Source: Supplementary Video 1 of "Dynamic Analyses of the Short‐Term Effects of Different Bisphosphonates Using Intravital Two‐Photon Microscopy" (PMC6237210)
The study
The authors image the inner surface of the skull bone in living, anaesthetised mice by two-photon microscopy, to study mature osteoclasts (bone-resorbing cells) shortly after a single intravenous dose of a bisphosphonate, a class of drug used for bone disorders such as osteoporosis.

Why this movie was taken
It compares local acidity at osteoclasts with and without drug. Female TRAP-tdTomato mice were ovariectomised one month earlier to give osteoporotic conditions. Red: mature osteoclasts (tdTomato). Green: pHocas-3, a chemical probe injected under the skin daily for 3 days, which fluoresces in acidic surroundings; overlap with red looks yellow. Four panels: control without bisphosphonate (top left), risedronate (top right), alendronate (bottom left, spelled "Arendronate"), minodronate (bottom right). Drug panels were filmed 12 h after injection. The printed clock runs from 0:00:00 to 0:30:00 (30 min); playback 900×. Scale bars 50 µm.

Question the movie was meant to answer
Where and how much acid-probe signal is there relative to the osteoclasts in each panel, and does it or the cells change over the recording?

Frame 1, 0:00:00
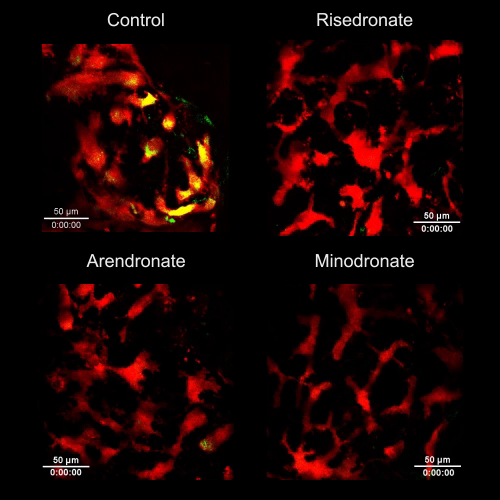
Mature osteoclasts, marked by TRAP-driven tdTomato, line the inner skull bone of these oestrogen-deprived mice, a state known to favour resorption. A resorbing osteoclast seals itself to bone and pumps protons through V-ATPases in its ruffled border, dissolving mineral so that proteases such as cathepsin K can digest the collagen. pHocas-3, known to anchor to bone mineral, brightens where that acid accumulates. Nitrogen-containing bisphosphonates are taken up during resorption and block farnesyl pyrophosphate synthase, depriving small GTPases of the lipid anchors that ruffled-border trafficking needs. The experiment asks whether acid output has fallen by 12 h.

In the control, many osteoclasts are already associated with acid: pHocas-3 overlaps strongly with cells clustered along one curved margin of the cavity, while neighbours show little, so activity is uneven. Thin cell-free probe signal along that margin probably marks acidified bone surface. Under risedronate and minodronate, osteoclasts remain plentiful, broad or branched, but only faint probe specks appear; under alendronate, one cell carries a clear patch. This fits suppressed acid secretion without wholesale osteoclast loss, although drug competing with the probe for mineral, or differences between these single fields, could contribute. One frame cannot show dynamics.

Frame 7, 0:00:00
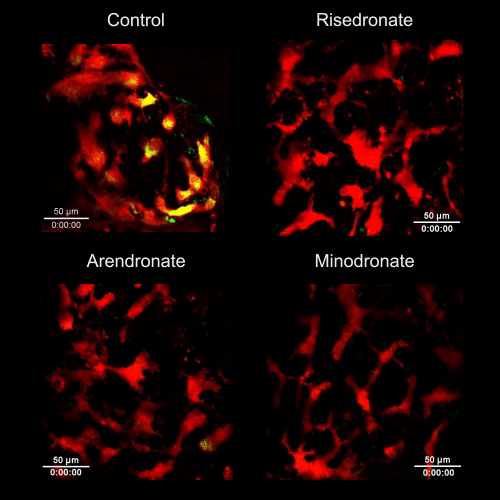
Neither the osteoclasts nor their acid signal changes here, and the clock still reads 0:00:00 in every panel. This is the same recorded moment held on screen, so the stillness says nothing yet about whether acid secretion is steady or whether the cells are moving. In the control, pHocas-3 still overlaps the same marginal osteoclasts. The risedronate and minodronate fields still have only faint specks, and the alendronate field keeps its single cell-associated patch.

The contrast between panels therefore remains a starting difference, already present 12 h after dosing, and not a response seen to unfold. Later clock times will have to show whether control cells hold, gain or lose their acid signal, and whether osteoclasts under drug still extend or withdraw processes.

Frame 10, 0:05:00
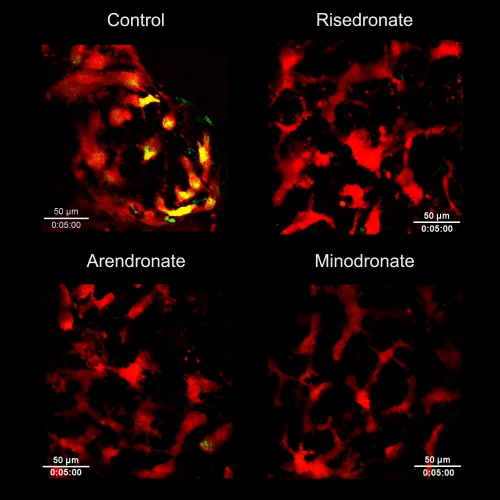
Acid secretion in the control appears sustained over these five minutes: the osteoclasts clustered along the cavity margin keep their pHocas-3 overlap in the same places. Because this probe is known to switch reversibly with pH, persistent signal probably reflects proton pumping that keeps pace with leakage and mineral buffering, although some acid could simply be trapped beneath the cells. Two inner control osteoclasts change modestly. The upper acid-associated cell becomes flatter and more elongated, and the central one shows less tdTomato beside its probe patch, with more overlap within it. They may be reshaping over their resorption sites, but a slight shift in focal depth could look similar.

Under risedronate and minodronate, osteoclasts largely keep their branches and positions without gaining acid signal, and the main alendronate patch persists. The drug-treated cells are not frozen: their outlines change about as much as the control's over this interval, roughly 13 to 19% of the labelled area in every field. Earlier intravital work found resorbing osteoclasts firmly adherent and non-resorbing ones sliding along bone (PMC6443987). Here outline movement alone does not separate acid-rich from acid-poor fields.

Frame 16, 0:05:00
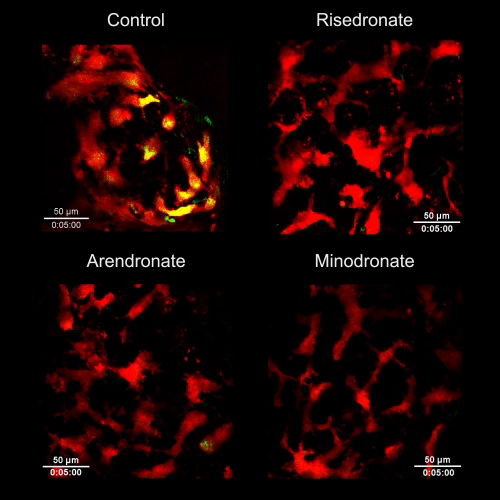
Neither the osteoclasts nor their acid signal changes here: every panel still reads 0:05:00, so this is the same recorded moment held on screen and adds no evidence that acid secretion is steady. The recording apparently samples the tissue about every five minutes. That is probably adequate for following whole cells as they reshape or shift over bone, but quick extensions of a process or brief swings in pH between samples would be missed.

The held view does show that, in the central control osteoclast, pHocas-3 occupies one side while much of the tdTomato-labelled body beside it has little probe signal. This would fit acid confined to a sealed patch of bone under part of the cell. Earlier time-lapse work with this probe flattened depth stacks into one image (PMC5775424); if that was done here, cell and acid seen together or side by side may lie at different depths.

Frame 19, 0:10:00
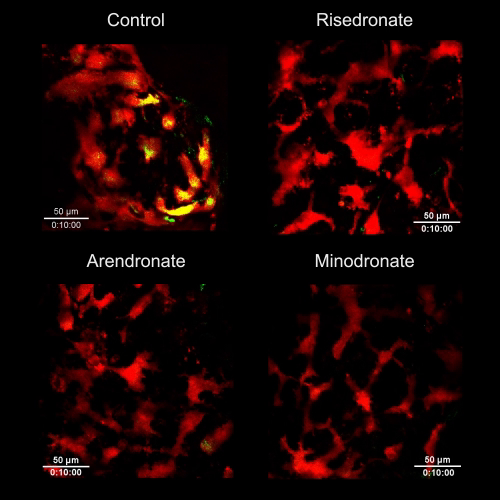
The control osteoclasts keep acidifying the same sites through ten minutes, but the balance between sites is shifting. The lowest, elongated osteoclast holds strong pHocas-3 overlap, and one small cell or cell portion at its end now has a clearly larger acid patch. By contrast, the rounded osteoclast near the upper acid-rich cell has lost about a fifth of its probe signal since 0:05 with no loss of tdTomato, and the acid patch in the elongated cell higher on the margin is also shrinking. Gains and losses side by side argue against bleaching of the whole field and fit local differences in proton pumping, although a small tilt or depth change could bring different acidified mineral into view.

The central osteoclast's probe patch looks smaller within a broader, dim tdTomato body, so its earlier apparent gain in overlap did not build.

Under the drugs, the osteoclasts hold their positions and main branches. Alendronate's cell-associated patch persists but is weaker than five minutes ago, by about a quarter. The speck at the upper edge of its field lies away from any clear osteoclast, so it cannot be taken as renewed resorption. Two tiny specks between risedronate-treated cells become brighter, still with almost no acid on the cells themselves.

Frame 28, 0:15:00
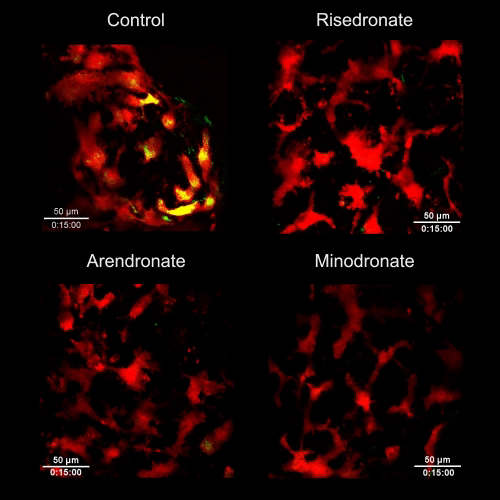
The control osteoclasts continue to hold acid at the same sites halfway through the recording, which fits resorption that in culture lasts from about 2 to 32 hours per pit (PMC5482982). Along the cavity margin, however, output is drifting apart: the lowest, elongated osteoclast now carries about a fifth more pHocas-3 signal than at the start, while the elongated cell above it has lost nearly a third and the rounded upper cell about 40%. The upper acid-associated osteoclast changes outline, its acid-rich end becoming more wedge-shaped with little loss of signal, so it may be adjusting its edge while keeping a sealed zone. A small probe spot appears on one side of an inner osteoclast opposite the margin, perhaps a new acid site. The probe patch in the central osteoclast is somewhat dimmer, and the cell-free spot beneath the lowest osteoclast has lost most of its larger lobe. Local neutralisation of acidified mineral could explain that loss, but slight focal drift could too.

Under the drugs, the osteoclasts keep their positions and main branches while their edges and thin processes go on changing. Alendronate's main patch persists but keeps fading, a small cell at the field's edge shows the first faint overlap, and the speck at the upper edge is gone, supporting the caution against reading it as resorption.

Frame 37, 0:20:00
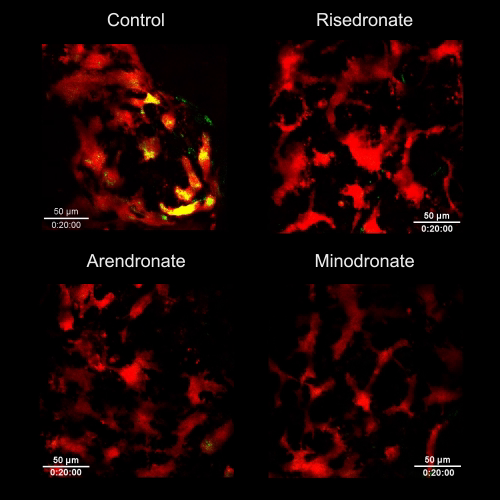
The control osteoclasts maintain acid at their established sites, but individual cells now diverge. A thin curved band of pHocas-3 is emerging along one edge of a lower inner osteoclast, where signal had been weak and diffuse; acid may be building in a compartment there. The lowest, elongated cell stays the strongest site. The central cell's patch recovers slightly and overlaps more with tdTomato, so its dimming was not lasting neutralisation.

Below the upper wedge-shaped osteoclast, the faint probe spot seen near a thin process since 0:05 is now more than twice as bright and about 5 µm nearer the cell body. It could be an acidic vesicle carried along the process, or acidified mineral touched by it; five-minute sampling cannot separate these.

The drug-treated osteoclasts also reshape. Under risedronate, a lobed cell becomes more compact as the fringe that reached toward a rounded tdTomato-positive piece withdraws. That piece has lain beside the cell, with weak probe signal, since 0:00, so it was not shed now and does not show apoptosis. Under minodronate, part of a thin process near one side of the field looks brighter. Alendronate's main patch fades further while the small edge cell's faint overlap grows; no drug field gains strong acid signal.

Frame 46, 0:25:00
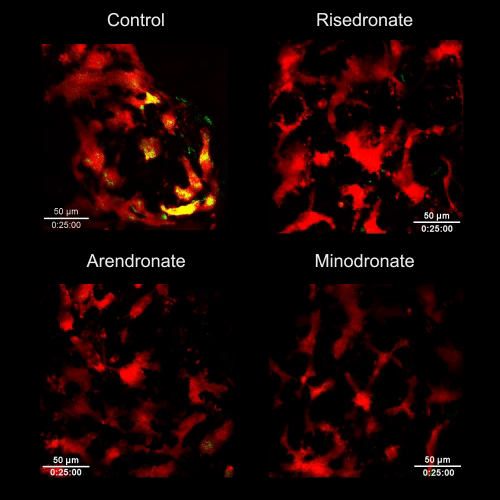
The control osteoclasts still acidify their established sites at 25 minutes, and the curved acid band along the lower inner osteoclast grows, so it is a real local gain and not a flicker. The small acid spot below the wedge-shaped osteoclast stays equally bright and lies another 5 µm or so closer to the cell, now against its body. An acidic vesicle carried along the process would fit, but so would a process shortening with acidified material attached, and five-minute sampling cannot prove this is the same object. The central osteoclast's probe patch spreads over more of the visible cell without clearly brightening. The elongated cell higher on the margin continues to lose acid signal.

Under risedronate, the rounded piece stays beside the lobed osteoclast, with no fragmentation visible, and two small cell-free or cell-edge specks brighten. Under alendronate, a lacy osteoclast narrows further into a diagonal strip with less tdTomato. The main acid patch is now about half its starting signal, while the small cell at the field's edge shows slightly more overlap than before. One cell can therefore lose acid while another, under the same drug, gains a little. Minodronate-treated cells keep their main branches without gaining clear acid signal.

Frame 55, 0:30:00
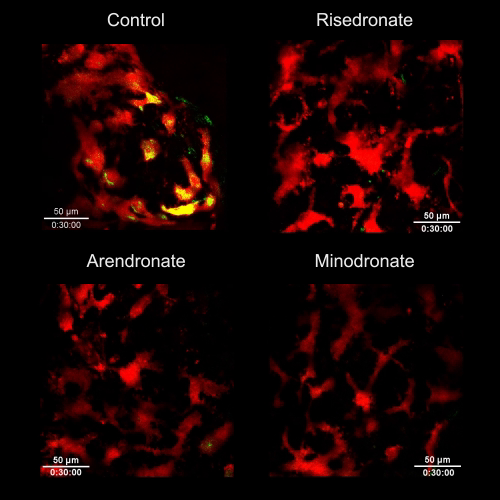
The control osteoclasts end the half hour acidifying mostly the sites where they began, so sustained secretion fits better than brief bursts, yet output has been redistributed. The lowest marginal cell carries about a fifth more pHocas-3 signal than at 0:00, while the elongated cell above it and the rounded upper cell have each lost about half. The lower inner cell's probe crescent, building since 0:20, is now bright, probably an actively acidifying resorption site. The central osteoclast is more compact, with acid concentrated on one side. The small spot stays at the edge of the wedge-shaped osteoclast's body, and the thin process beyond it is no longer seen, which fits withdrawal of that process.

Under risedronate, one limb of the lobed osteoclast curves down again into an arch around a gap, so that withdrawal was reversible; the rounded piece remains unfragmented. Alendronate's lacy cell thins further, and the main acid patch has shrunk to a small bright point in a faint surround. Under minodronate, a thin bridge between two cells fades almost to background, with almost no acid signal anywhere. Low acid output alongside persisting osteoclasts fits early functional inhibition, but single fields and no pre-dose view cannot prove it or rank the drugs.

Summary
Osteoclasts dissolve bone by pumping protons into a sealed compartment against the mineral, and pHocas-3 reports that acid. In the control, most acid sites lasted from 0:00 to 0:30, so acidification probably persisted, but output shifted between cells. The lowest marginal osteoclast gained about a fifth in probe signal. The elongated cell above it and a rounded upper cell each lost about half; the rounded cell kept its tdTomato. A lower inner cell built a clear acid crescent from 0:20 onward. The central cell only fluctuated. Opposite changes side by side argue against simple bleaching.

Under the drugs, osteoclasts stayed plentiful and kept most positions, with little acid throughout. The main alendronate patch faded to about half its starting signal, while a small cell at the field's edge gained faint overlap from 0:15. A risedronate-treated cell became more compact at 0:20 and formed an arch again by 0:30. Nitrogen-containing bisphosphonates are known to block the prenylation of small GTPases (PMC4296324), which could silence acid secretion before cells die. Slight depth changes may explain some small shifts.

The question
The movie answers this partly. About 12 to 15% of the control's osteoclast area carries clear acid signal, concentrated on marginal cells and some inner ones, with thin cell-free streaks along the margin. The same threshold gives under 1% under alendronate, falling with time, and under 0.1% under risedronate and minodronate, where signal is mostly small specks, a few brightening under risedronate. The contrast is present at 0:00 and holds through 0:30. Lower acid output 12 h after dosing is therefore supported, as earlier work with this probe found one day after risedronate (PMC5775424), but its onset is not shown. Single fields, no pre-dose view, display settings that may hide weak signal and different local anatomy prevent firm attribution or ranking. The probe itself binds bone through a bisphosphonate group (PMC6443987), so drug could also compete with it for mineral.

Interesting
First, control osteoclasts differ and their acid changes independently within half an hour. They could be at different stages of resorption, or expose different depths. The changes are clear, their cause uncertain. Full-depth stacks with bone second-harmonic signal, followed for hours, would test this.

Second, acid streaks along the control margin persist for 30 minutes without visible osteoclasts, whereas a cell-free spot beneath the lowest cell nearly disappears. The streaks may be recently resorbed mineral, the edge of an unseen compartment, or nonspecific probe signal. I have low confidence in any one. Deeper stacks, a pH-insensitive bone-bound dye and acute V-ATPase inhibition would separate them.

Third, drug-treated osteoclasts change outline about as much as control cells every five minutes, roughly 12 to 20% of their area, while acid stays low. Shape control may outlast acid secretion, and drug uptake may vary between cells, as the opposite trends of two alendronate-treated cells hint. I am moderately sure of the first, less of the second. Fluorescent bisphosphonate, an actin reporter and imaging from before dosing would test both.

